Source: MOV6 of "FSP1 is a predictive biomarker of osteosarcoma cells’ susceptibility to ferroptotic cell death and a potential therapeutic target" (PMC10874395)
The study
The authors compare three human osteosarcoma lines, U2OS, MG63 and HOS, for their sensitivity to ferroptosis (an iron-dependent cell death driven by lipid peroxides), and ask whether this is related to mesenchymal features such as migration and invasion.

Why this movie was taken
It is one of six wound-healing movies (MOV 1-6). Cells were grown to 100% confluence in 6-well plates, scratched with a p200 pipette tip and filmed on a Leica THUNDER imager. No drug treatment is described for this assay. The file does not name the line; from the file order it is probably HOS, but this is not certain. The view is a single greyscale transmitted-light panel with no fluorescent marker; the black side bars are only padding. The methods give one image every 30 min over 24 h, but this file has only 16 frames, so the real interval between them is uncertain. No clock or scale bar is printed.

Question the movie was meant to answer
Do the cells at the edges of the scratch move into the cell-free area, how, and how much of it is covered over time?

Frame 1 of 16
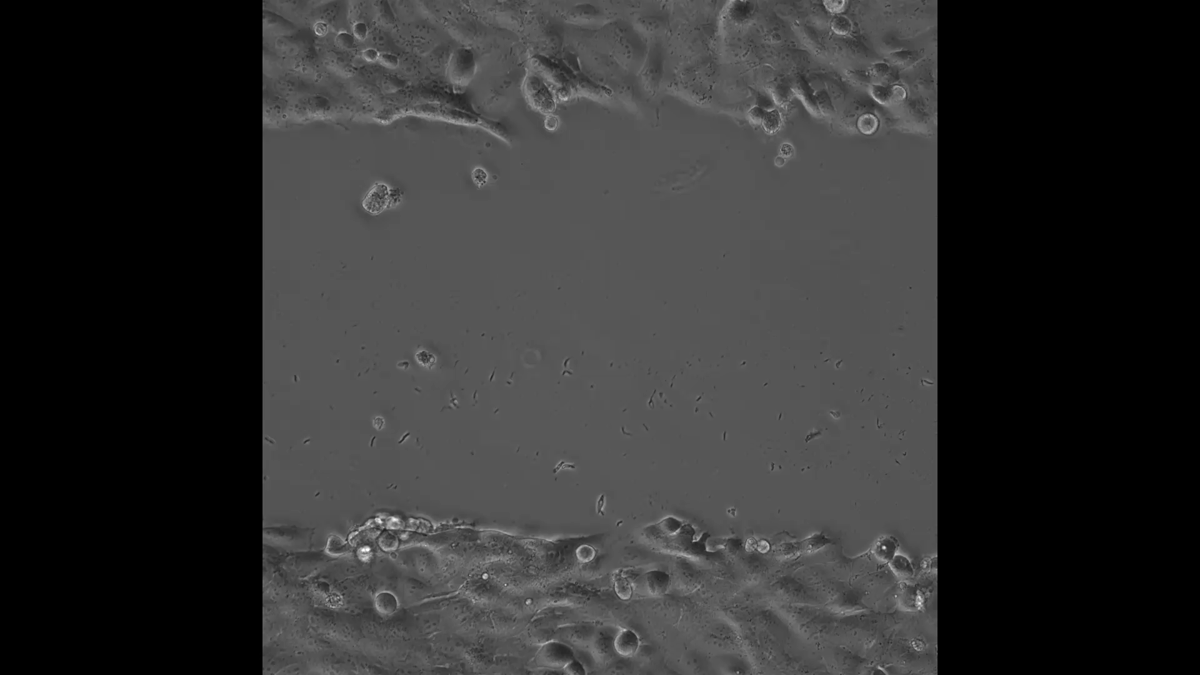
This is a confluent sheet of human osteosarcoma cells, probably HOS, that has just lost a strip of cells to a pipette tip. Cells at the new edges lose neighbours on one side, and in wounded cultures generally this release lets them polarise: Rac- and Arp2/3-driven actin assembly pushes out a lamellipodium, new integrin adhesions grip the surface, and myosin contraction pulls the body and rear forward. Mesenchymal-type tumour cells have weak cell-cell junctions, so they may advance as loose individuals rather than as a cohesive epithelial-like sheet. The assay tests that, and how fast the gap is covered; division could also contribute.

At this point the wound is fully open. The two fronts face each other across a bare zone of roughly 60% of the field height, holding only a few rounded, granular cells or clumps, probably dislodged and damaged. Behind the fronts the cells are flat and crowded, with scattered round cells that could be mitotic, loosely attached or dying. The lower front still carries a ridge of rounded, bright cells, probably scraped up by the tip. On the upper front, one spindle-shaped cell lies mostly along the edge with its tapered tip reaching into the gap, but a single frame cannot show whether it is migrating.

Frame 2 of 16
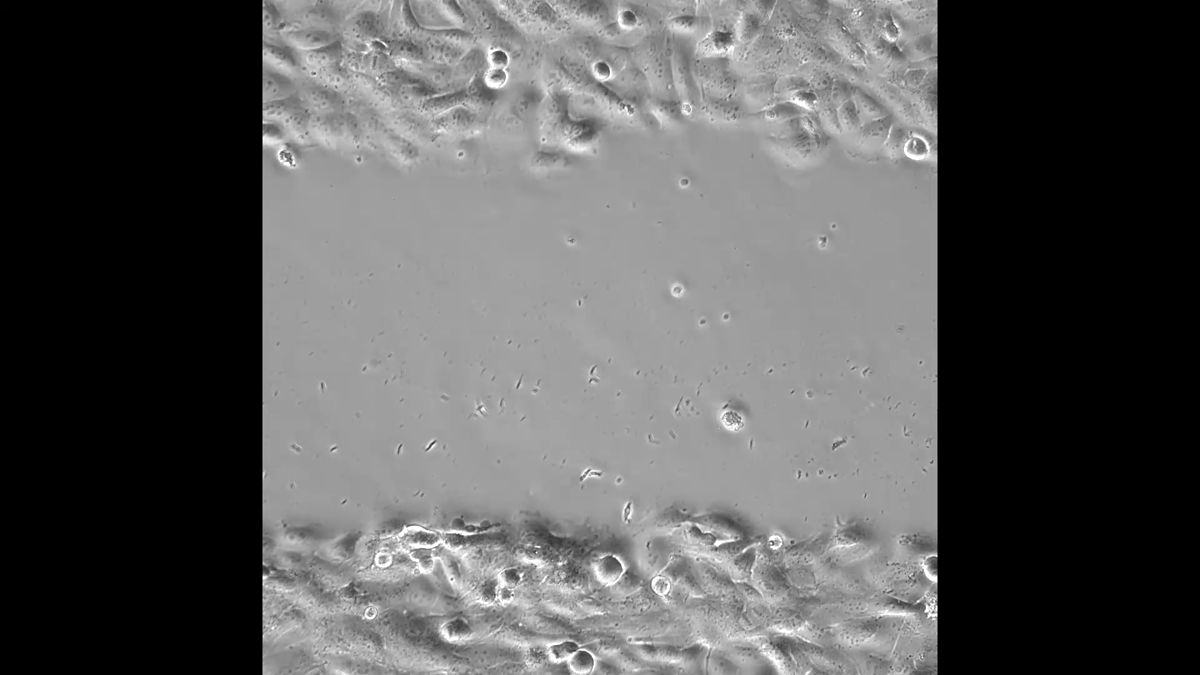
Both wound edges have begun to advance, so cells released by the scratch are already moving onto bare plastic. Measured against fixed marks on the dish, since the field itself shifted, the upper front has moved in further than the lower one, and the gap has narrowed by roughly a tenth. The upper advance is uneven: broad, flat lobes bulge out while the stretch between them lags. That suggests groups of neighbours spreading and crawling forward, probably by lamellipodia, though the blurred margins hide any ruffles. No living cell has clearly broken away alone.

The spindle-shaped cell on the upper edge is no longer recognisable, having probably reshaped or merged into the front. On the lower front, the scraped-up ridge is flatter, with some round cells remaining, so its cells have probably respread or been shed. The clumps in the gap have disappeared and another has appeared, which fits loose, drifting debris. Two touching round cells behind the upper front could be a recent division, but one frame cannot establish this.

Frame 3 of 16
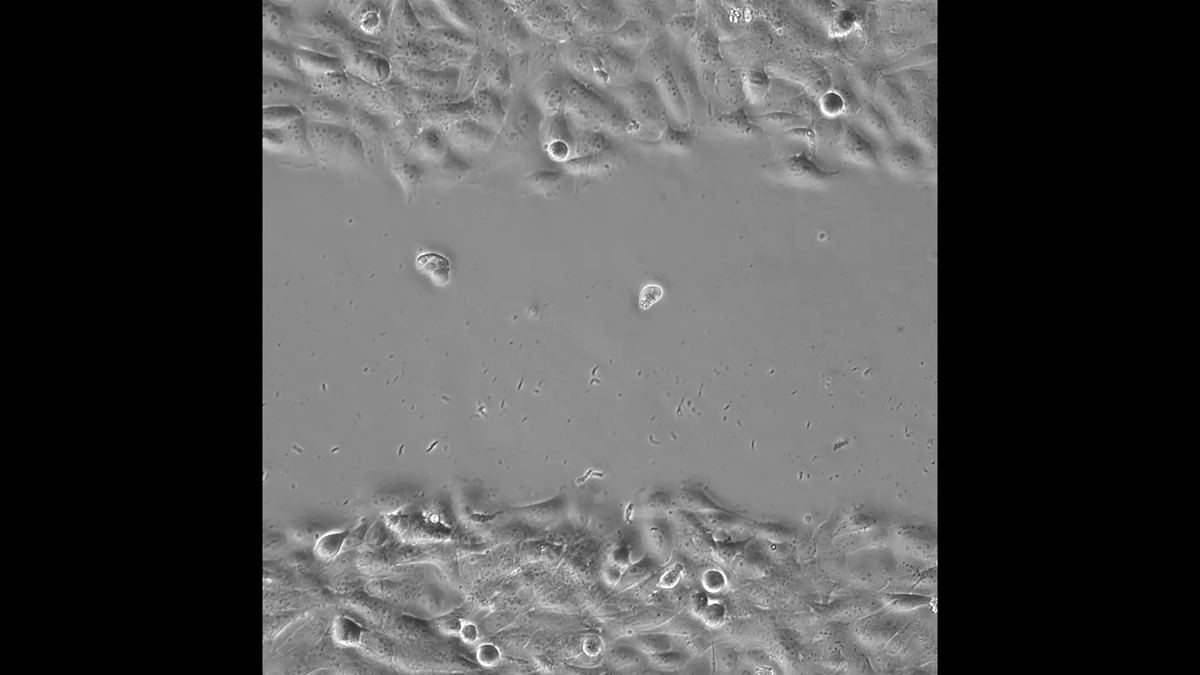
Both fronts keep advancing, and the lower one has now caught up in pace: measured against fixed marks on the dish, a mark that lay just ahead of it is now flanked by cells. The gap has narrowed by roughly another eighth to a seventh. The lower edge's early lag therefore probably reflected scrape damage: most of its ridge of rounded cells is gone, leaving one dark, granular remnant, and broad, flat cells now extend beyond it.

Leading cells are also becoming more individually shaped. One on the upper front tapers to a point directed into the gap, and another bears short, spiky processes. This suggests polarised, actin-driven protrusion with neighbours pulling loosely on one another, but all remain in contact with the front.

The touching pair of round cells is no longer recognisable; daughters may have flattened, or loose cells drifted off. New rounded clumps in the gap have not spread, so they contribute nothing to closure.

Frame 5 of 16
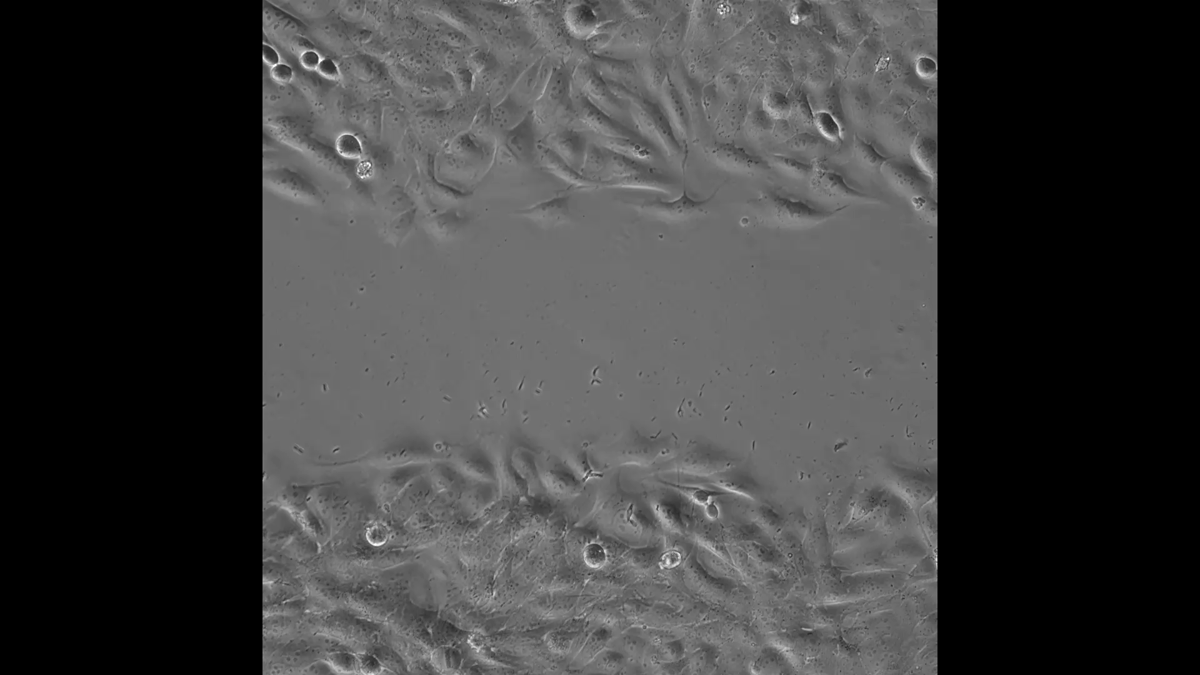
The sheet keeps closing by crawling, now with both fronts contributing about equally: the gap has lost roughly another quarter of its width over two frames. Lower-front cells have passed the branched mark on the dish that they had only flanked. The mark has stayed put, so the cells are moving over the surface and not pushing debris ahead, though a stretch of this front still lags as a notch.

On the upper front, one leader first becomes star-shaped, then flattens along the edge while trailing a long, thin process to cells behind. Its body is probably advancing faster than its rear adhesions release, which fits weakly joined mesenchymal cells. Other leaders stretch parallel to the wound, so polarity is not strictly forward.

A bilobed round cell near the lower front appeared and was gone one frame later, with flat cells in its place, and touching round pairs now lie behind both fronts. These are probably divisions, adding cells, but migration still appears to drive most closure. The rounded clumps in the gap have drifted off.

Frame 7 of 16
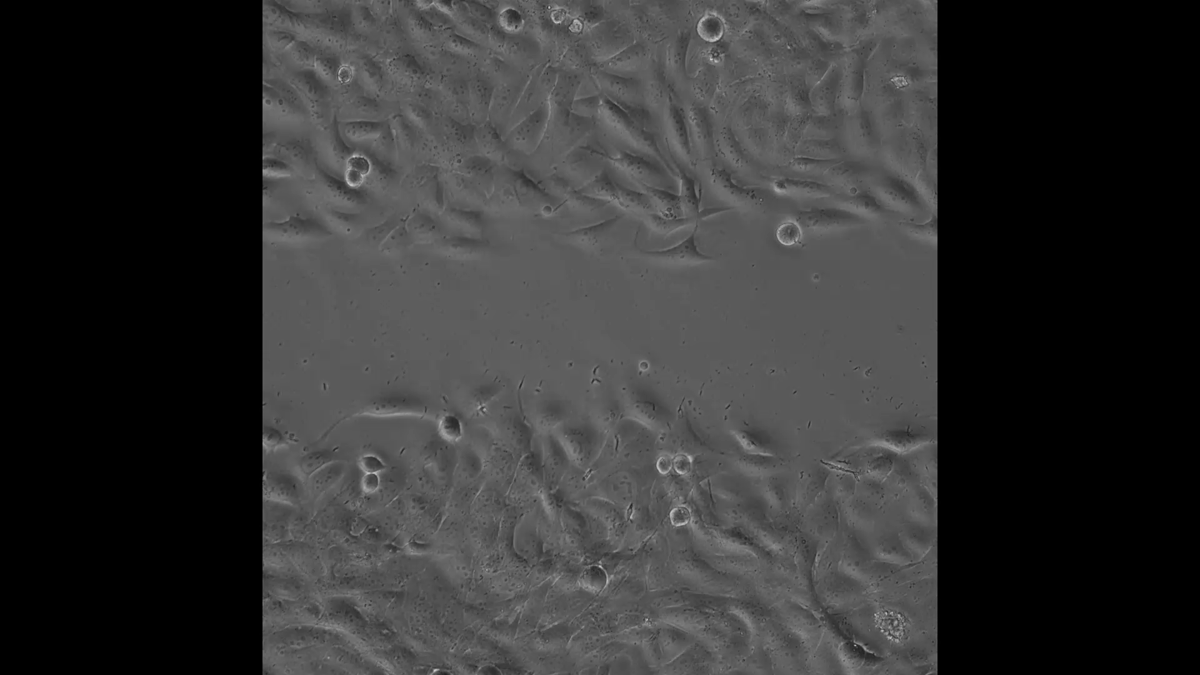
The sheet keeps closing by crawling, and individual cells are pulling ahead of it. The gap has lost about another third of its width, with the lower front now moving somewhat faster. A leader there stretches along the edge on a long curved tail, and a triangular one on the upper front hangs from thin strands, each with bare space opening behind it. This fits weak cell-cell adhesion: leaders outrun their followers but stay tethered.

Cells passing over the branched mark have broken it. One arm has kept its place, like the other marks around it, while the other has come loose and been carried obliquely forward within the sheet. The loose arm is therefore probably debris dragged by the traction of the cells in contact with it, which shows that cells behind the edge pull on the surface too.

Division evidence is stronger: a cell behind the upper front stayed round, then became a touching pair. Another pair appeared behind the lower front within one frame. Divisions probably replenish the sheet, but edge displacement this fast still points mainly to migration.

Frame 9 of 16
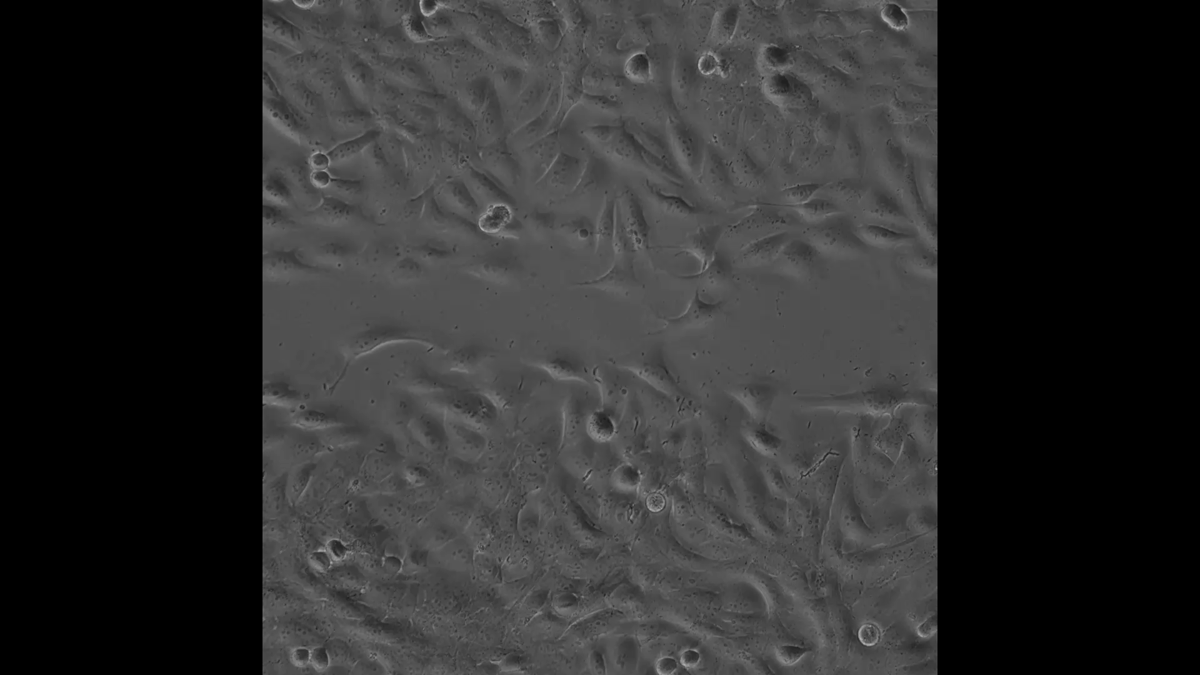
Migration has now outrun cell-cell attachment: the triangular leader on the upper front has pulled free and is crawling alone across bare plastic, almost to the opposite front. By frame 8 its strands had gone and empty surface lay behind it, so the earlier "stay tethered" reading no longer holds for this cell, although a very fine thread could escape detection. Probably its traction exceeded weak junctions. Star-shaped followers are drawing up behind it.

The gap has lost roughly another two-fifths of its width, leaving about a quarter of the original. The lower front advances fastest where a crescent-shaped leader, dragging a long tail, has moved well ahead of its followers; elsewhere that front lags, leaving the gap about twice as wide there. A fixed mark formerly just ahead of the lower front now lies among cells, confirming real displacement.

The round pair behind the lower front gave way to flatter cells, probably daughters respreading. Behind the upper front, a round cell became lobed, perhaps cytokinesis, but its lumpy outline could also be death-related blebbing.

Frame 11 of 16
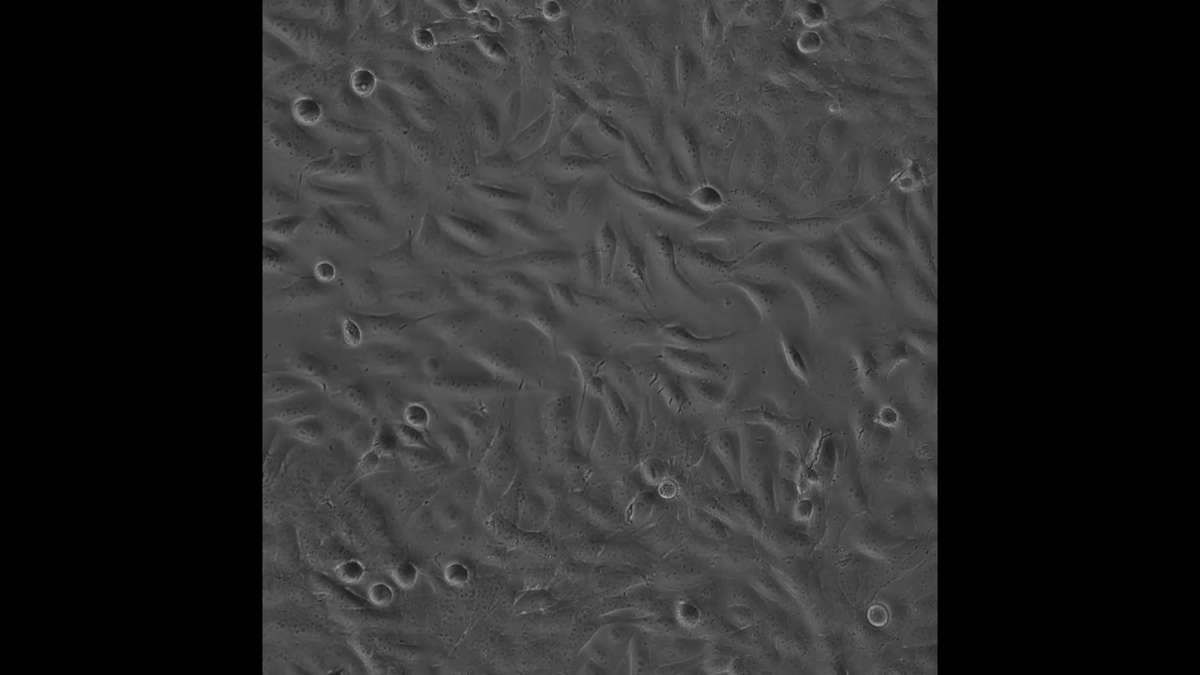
The two fronts have met along most of the wound. Cells crawling from both sides still left an open strip one frame ago; now they interleave across it, leaving small gaps and one larger bare pocket where the gap was widest. There is no straight seam: elongated cells lie at mixed angles among slivers of bare plastic, as expected when weakly joined mesenchymal cells meet individually. The free triangular leader first flattened along the gap, then was engulfed by the crowd, so I can't identify it with certainty. In the remaining pocket, what is probably a single spindle-shaped cell has turned from lying along the wound to pointing across it. Cells behind the edge are still pulling: the arm torn off the branched mark has been carried forward by about a tenth of the original wound width, and a separate, longer rod of debris has swung round to point across the wound.

A lower-front cell became a bright touching pair, then gave way to flat cells, so division probably supplies cells even near the edge. The lobed cell behind the upper front instead broke into a cluster of small blebs and disappeared, favouring death over cytokinesis.

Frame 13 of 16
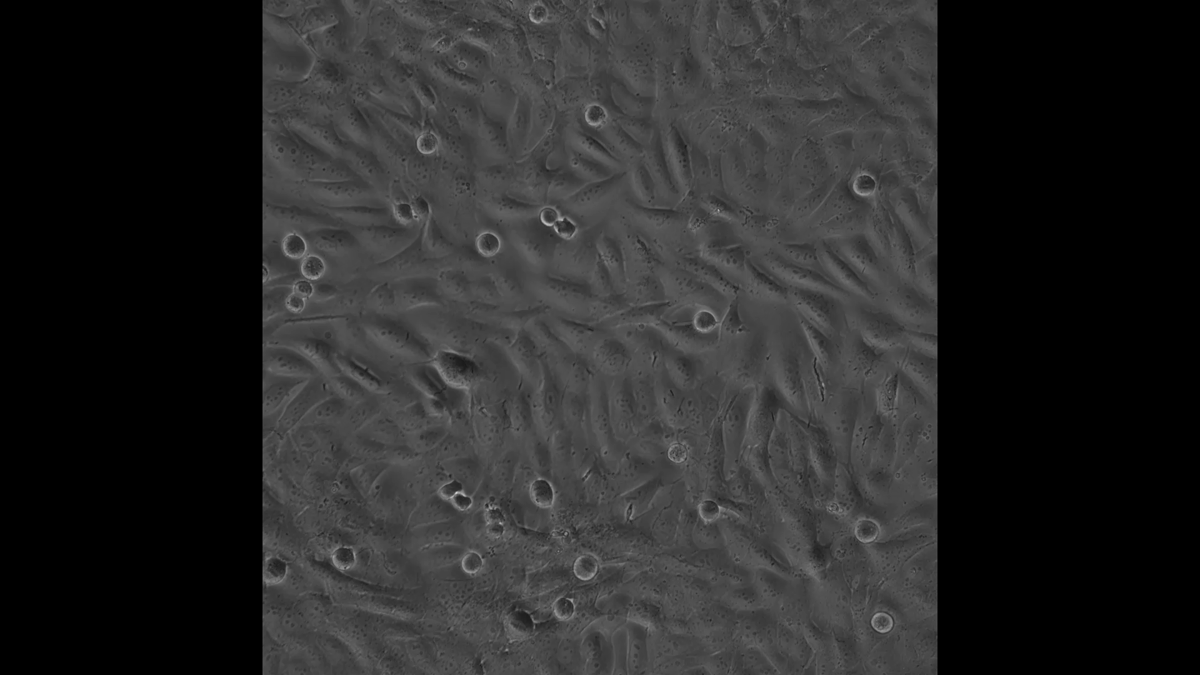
Crawling has now closed the wound. Cells fill the widest pocket from both sides, leaving at most a smooth patch near the old midline that could be bare plastic or a very thin cell. Contact has not stopped the cells: the longer rod of debris is carried on into ground that was among the last to be covered, so traction continues inside the closed sheet. Elongated cells still lie at mixed angles overall, but below the old midline patches of neighbours already stand side by side across the former wound.

Division is now much better supported. Three round cells, one inside the former wound below its old upper edge, one at that edge and one deep behind the lower front, became touching pairs and then flattened or disappeared; the first left two small, granular cells side by side, as expected of respreading daughters. Round cells and pairs now lie across the former wound, so proliferation is probably filling in the newly covered ground. Not every round cell is mitotic: a granular one deep behind the lower front stays round throughout, probably dying or loosely attached. The spindle-shaped cell in the pocket can't be followed; a blebbed clump briefly occupied its place, so death is possible.

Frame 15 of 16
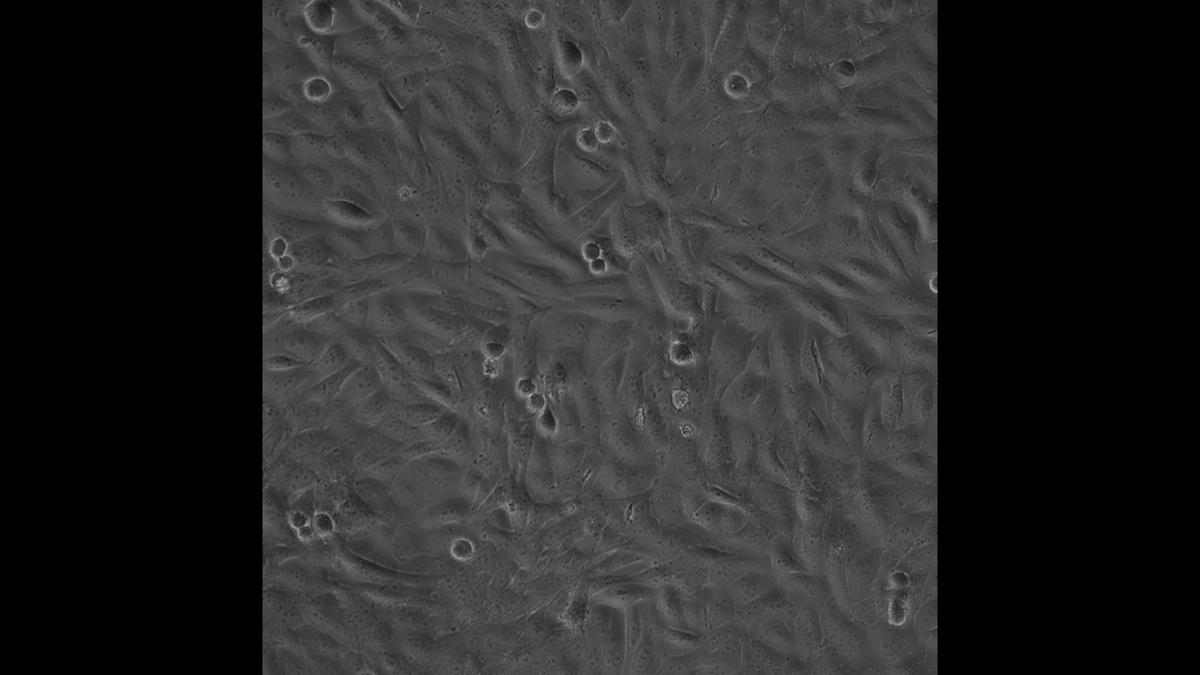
Migration has done its main work, and the sheet now looks like a closed, dividing monolayer. Flat cells occupy the smooth patch that may still have been bare near the old midline, so coverage is essentially complete. Cells still change shape and position, but traction now mainly rearranges neighbours. Locally, they lie in parallel bundles: along or oblique to the old midline above it, more across it below. Elongated mesenchymal cells often align this way when crowded.

Contact has not stopped the cell cycle. One round cell inside the former wound, above its midline, became a touching pair. Another split earlier at the old upper edge, and its daughters remain round; a third, also inside the former wound, gave way to a flattening cell with a cleft across it, probably daughters respreading. Most round cells behind the lower front disappeared within one frame, consistent with respreading or detachment.

Some cells are probably dying. A granular round cell within the former wound has moved closer to the midline and shrunk, with new granular fragments nearby. The granular cell that stayed round deep behind the lower front has gone, and an irregular bright remnant now lies near its place. No cause can be assigned.

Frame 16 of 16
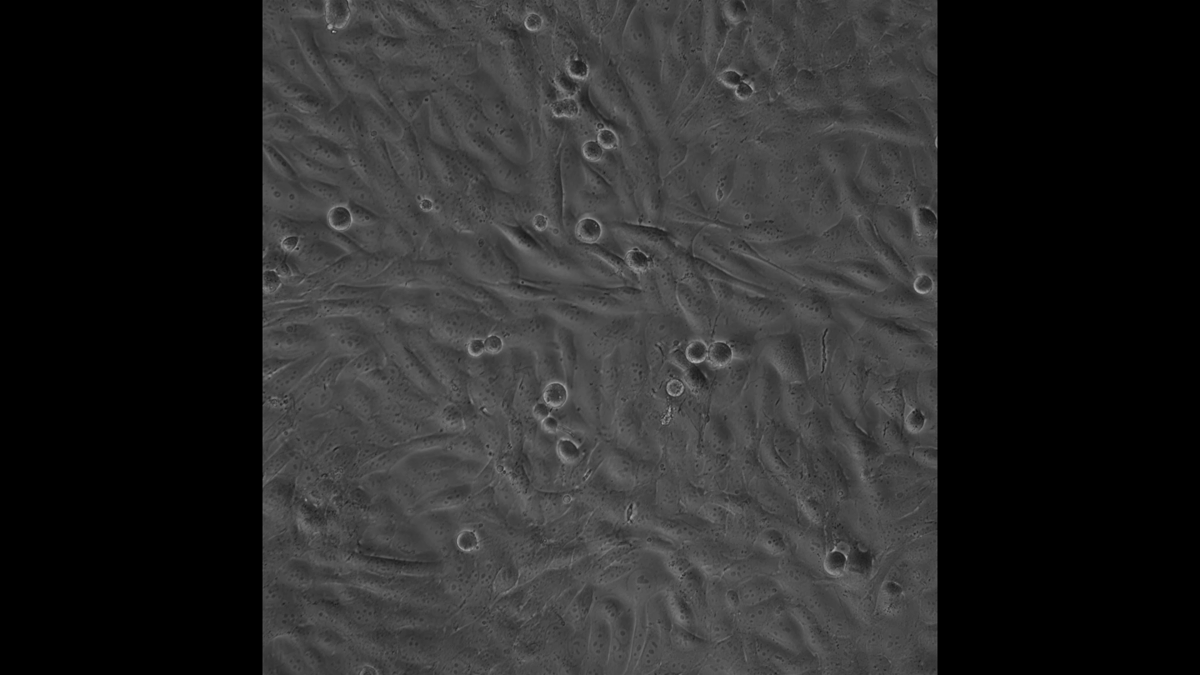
The wound stays closed, and the sheet keeps dividing and rearranging. A round cell behind the old upper front has become a touching pair, and so has another inside the former wound. Both are probably cytokinesis, so crowding has not stopped the cell cycle. One frame ago, a dark spindle-shaped cell lay in the former wound below its old upper edge; a round cell now sits there, probably the same cell loosening its adhesions for mitosis. One pair above the midline has gone, but a larger round cell and a dark, compact one now lie nearby, so the daughters may have respread or simply separated; two other pairs remain round. The largest touching pair is less certain: each cell is about as big as the single round cell before it, so they may be neighbours.

A rod of debris has moved while nearby marks stayed put, so traction persists. Granular bodies just below the old midline have shifted and dwindled from four to two, suggesting dispersing dead material.

Overall, the cells closed the gap mainly by loosely coordinated crawling, with division contributing. Without blocking division, its share cannot be measured, and the uncertain frame interval prevents a reliable speed.

